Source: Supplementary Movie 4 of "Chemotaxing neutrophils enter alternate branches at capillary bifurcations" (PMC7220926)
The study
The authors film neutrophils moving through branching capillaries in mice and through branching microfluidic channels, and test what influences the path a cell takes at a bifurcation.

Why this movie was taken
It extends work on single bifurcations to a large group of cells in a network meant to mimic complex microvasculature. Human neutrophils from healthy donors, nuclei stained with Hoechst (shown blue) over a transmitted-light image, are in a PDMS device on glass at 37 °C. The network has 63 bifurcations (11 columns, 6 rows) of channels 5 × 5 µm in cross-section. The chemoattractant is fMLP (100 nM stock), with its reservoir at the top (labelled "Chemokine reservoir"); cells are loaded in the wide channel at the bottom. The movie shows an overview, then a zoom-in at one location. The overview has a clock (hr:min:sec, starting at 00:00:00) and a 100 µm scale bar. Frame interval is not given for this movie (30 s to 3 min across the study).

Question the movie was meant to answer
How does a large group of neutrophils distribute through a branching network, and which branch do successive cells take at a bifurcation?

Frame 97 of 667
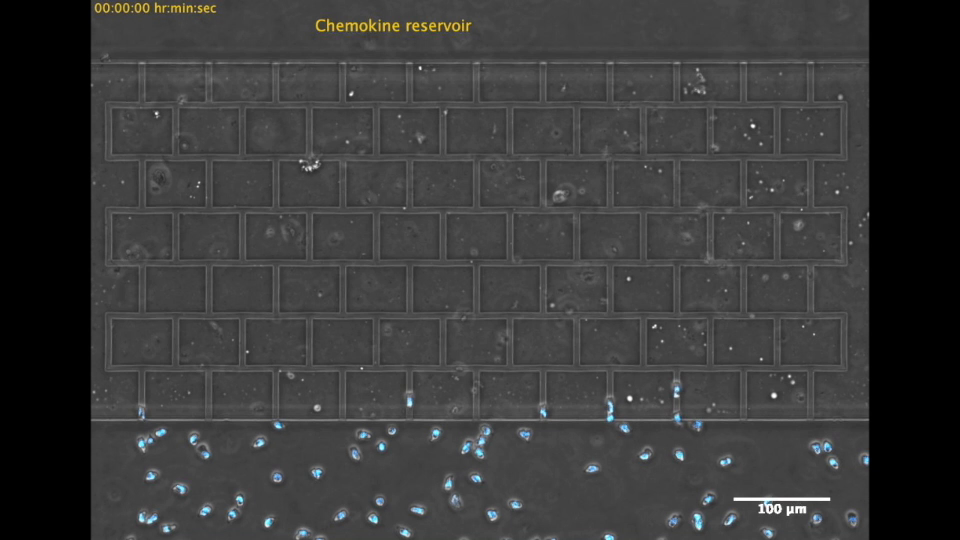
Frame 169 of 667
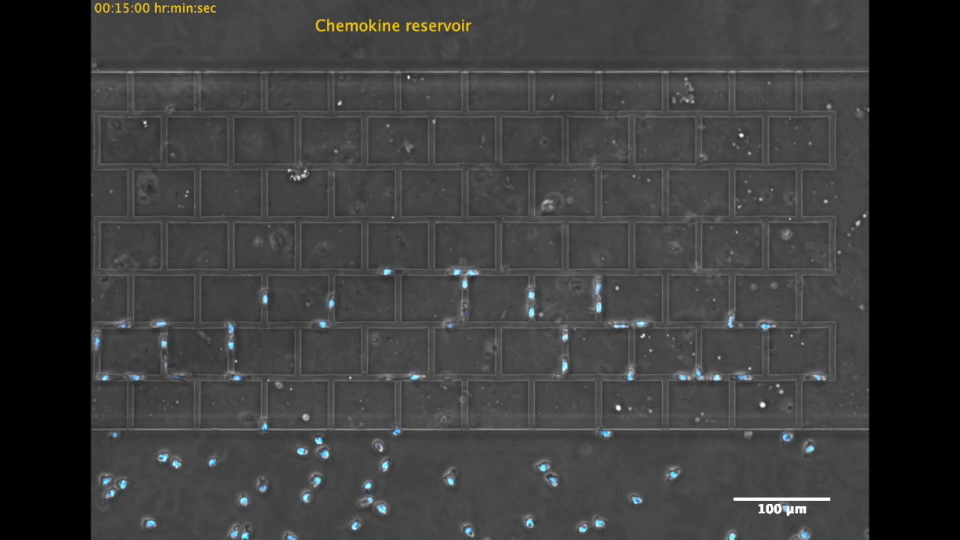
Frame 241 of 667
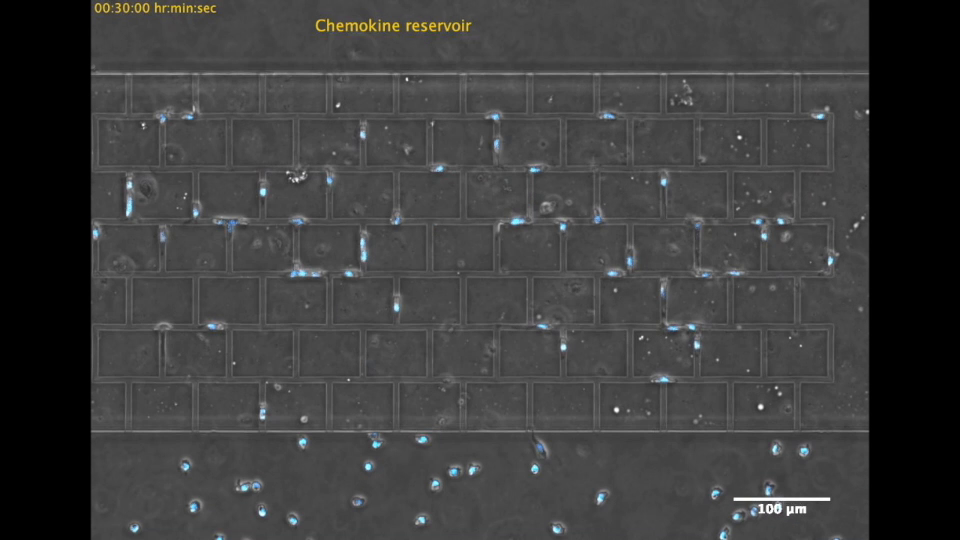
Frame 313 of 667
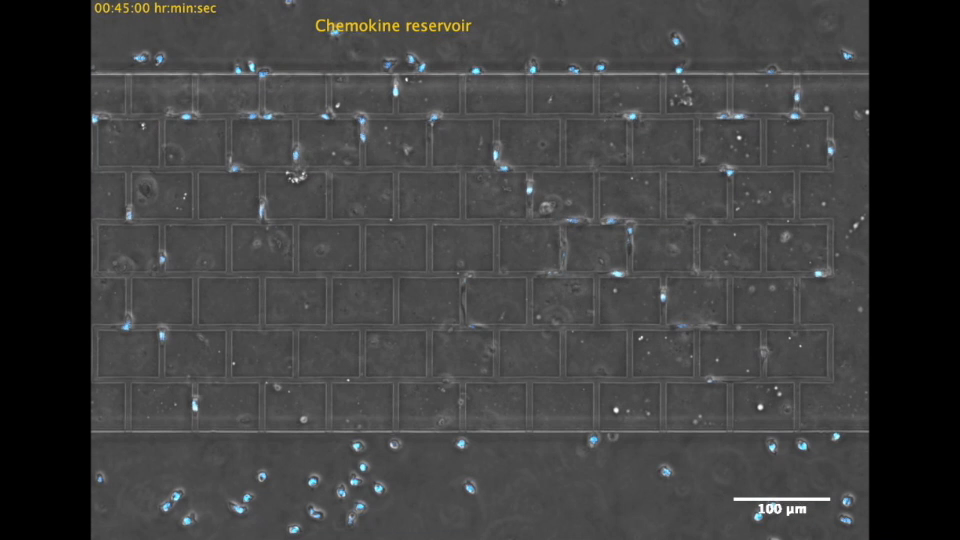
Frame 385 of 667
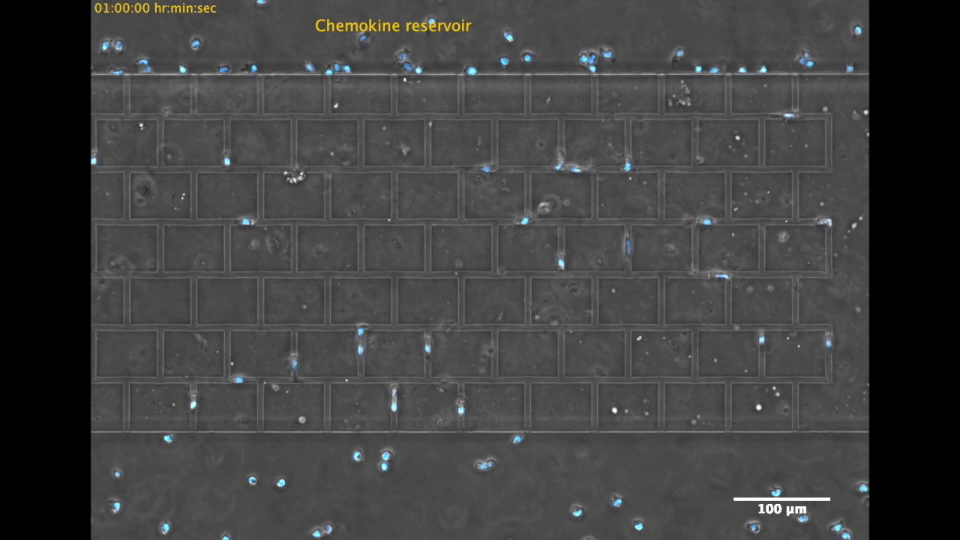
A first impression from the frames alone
Recruitment may limit itself: a crowded network could suppress entry until it clears. Seen: many cells enter early, entry then falls to a trickle while the network holds a dispersed crowd, and a second group enters from about 55 min, when the upper and middle tiers have thinned. Rounded cells remain in the loading channel throughout, so supply was not exhausted. Inference: cells inside may reduce fMLP reaching the entrances by obstruction or consumption, making a delayed negative feedback that gives pulses. Relay signals, cells drifting in the loading channel, or random searching for entrances are alternatives.

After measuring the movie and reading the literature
Neutrophil entry fades with the queue; pulses unproven
White blood cells entered this channel maze less often as fewer were left waiting at its edge; the apparent second wave is no more than chance would give, and the data show no strong slowing of entry by a crowded maze, although mild slowing cannot be excluded.

Neutrophils leave a wide loading channel through eleven narrow entrances and climb towards fMLP. The first reader saw early crowding, a lull and a second group at about 55 min, and proposed that a full network suppresses entry until it clears. The decisive experiments (loading density, tracer in this network, LTB4 block) are not available, so what follows is correlation in one movie.

After registering the drifting stage and removing repeated frames, I tracked 74 entries. The decline is real: 11 entries per 5 min at first, 2-5 after 20 min, while the network fills to about 49 nuclei and empties to about 24. The second group is not established: 13 entries in 16 min against 22 in the preceding 32 (p=0.72), with no burst beyond chance. Supply also fell: visible loaded cells halved and cells at the wall dropped from 13.6 to 1.9.

Entry per waiting cell stays roughly flat through filling, crowding and clearing. A stricter version, with waiting cells counted before they enter and the first 5 min left out, keeps this result but weakens it (AIC 83.3 vs 90.9), and overall supply fits almost as well (84.1); occupancy adds nothing. At the same clock time, columns with cells near their entrance receive the entries.

If cells in an entrance channel shut off the signal below, the next cell should hesitate. It does not measurably: 21 of 67 entries followed with another cell already in the channel, at 1.07 times the rate for an empty one (p=0.79). I first found higher entry behind other cells; that came from approximate entry times and is withdrawn.

Several measurements lean the other way. Occupancy has a negative coefficient against the loading-strip count (-0.24, SE 0.11), fading to about -0.1 in the stricter test. The fraction of wall visits ending in entry is lowest at 30-45 min (5 of 11). Drift of loaded cells to the wall is lowest at 20-40 min. All are confounded with time or rest on few cells, and the tracer gradient becomes shallower by itself. The test would detect two-fold suppression 85% of the time but 0.7-fold only 34%, so mild feedback remains possible.

The paper shows attractant shadowing in small channels and uses it to explain branch choice; I found no entry-rate analysis. The nearest paper, from the same laboratory, studied declining fMLP recruitment and ruled out scavenging and stop signals. The pulse is not supported; draining supply, perhaps with a changing gradient, is sufficient. The cause is untested.

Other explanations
1. Obstruction at the entrance, about 5%. Corrected test, state taken 1 min before entry: 21 of 67 entries followed with a cell already in that bottom channel, 0.126 vs 0.118 per near-cell-minute (ratio 1.07, p=0.79); 0.5 min before, 23 of 69, ratio 1.17, p=0.60. After 20 min the ratio is 0.81 (5 of 35), 1.27 or 1.08 by lag, none significant. No suppression, and no enhancement either.
2. Network-wide fMLP shadowing that weakens drift to the wall, about 15% as a contributor. For: upward drift of loaded cells away from the wall 4.3, 4.9, 0.9, 0.9, 1.8, 2.8, 1.9 um/min by 10-min bin. Figs 5, 6h,j and Supp. Fig. 4 show lower or flatter tracer behind cells in small channels. Against: late intervals overlap those at 20-40 min; occupancy coefficient with time fitted -0.64 (-1.26 to 0.03) overall, -1.26 (-2.55 to -0.13) from 10 min, unresolved from 20 min.
3. Passive change of the fMLP gradient, about 35% as a contributor. Supp. Fig. 1b: shallower tracer profile at 90 than at 0 min, although the text calls the gradient maintained for more than 90 min.
4. A real pulse at about 55 min (relay or cohort), about 5%: passes no burst test.
5. Bulk flow bringing cells in: mean lateral drift about 2 um/min or less.
Contributors can coexist, so these do not sum to 100%.

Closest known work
PMC5507070 (opened; same laboratory): nearest. fMLP recruitment of human neutrophils reaches a plateau at about 90 min while a gradient remains; recruitment depended on cells available; scavenging and a stop signal were ruled out in favour of lost temporal gradients. Differs: 200 reservoirs, no branching network, no per-entrance queue. Left as new here: only an entry count for one network movie, not a new phenomenon.
PMC7220926 (source, opened): shadowing behind cells, not linked to entry.
PMC4794234 (opened): leading cells break down attractant and followers lose direction; same logic as the proposed feedback, different system.
PMC5789854 (opened): neutrophil maze with fMLF/LTB4; passages read give no occupancy feedback.
PMC9038224 (not opened; search): review of neutrophil migration and swarming.

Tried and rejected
My own first claim that entry is higher behind another cell (0.195 vs 0.116 per near-cell-minute) is withdrawn: entry time was approximated, so slow early cells could count as their own predecessor. With entry timed at the wall the ratio is 1.07-1.17. Burst scans at four windows. Lagged occupancy-to-entry correlation: negative at every lag, -0.27 to -0.47, as feedback would predict, but with no distinct delay peak and shared with the time trend; wall cells r=0.68-0.71 at 0-2.5 min, 0.50-0.57 without the first 5 min. Lower-tier occupancy: 0.00. Local occupancy above an entrance, within time bin: r=-0.13, p=0.09, weakly in the direction of suppression.

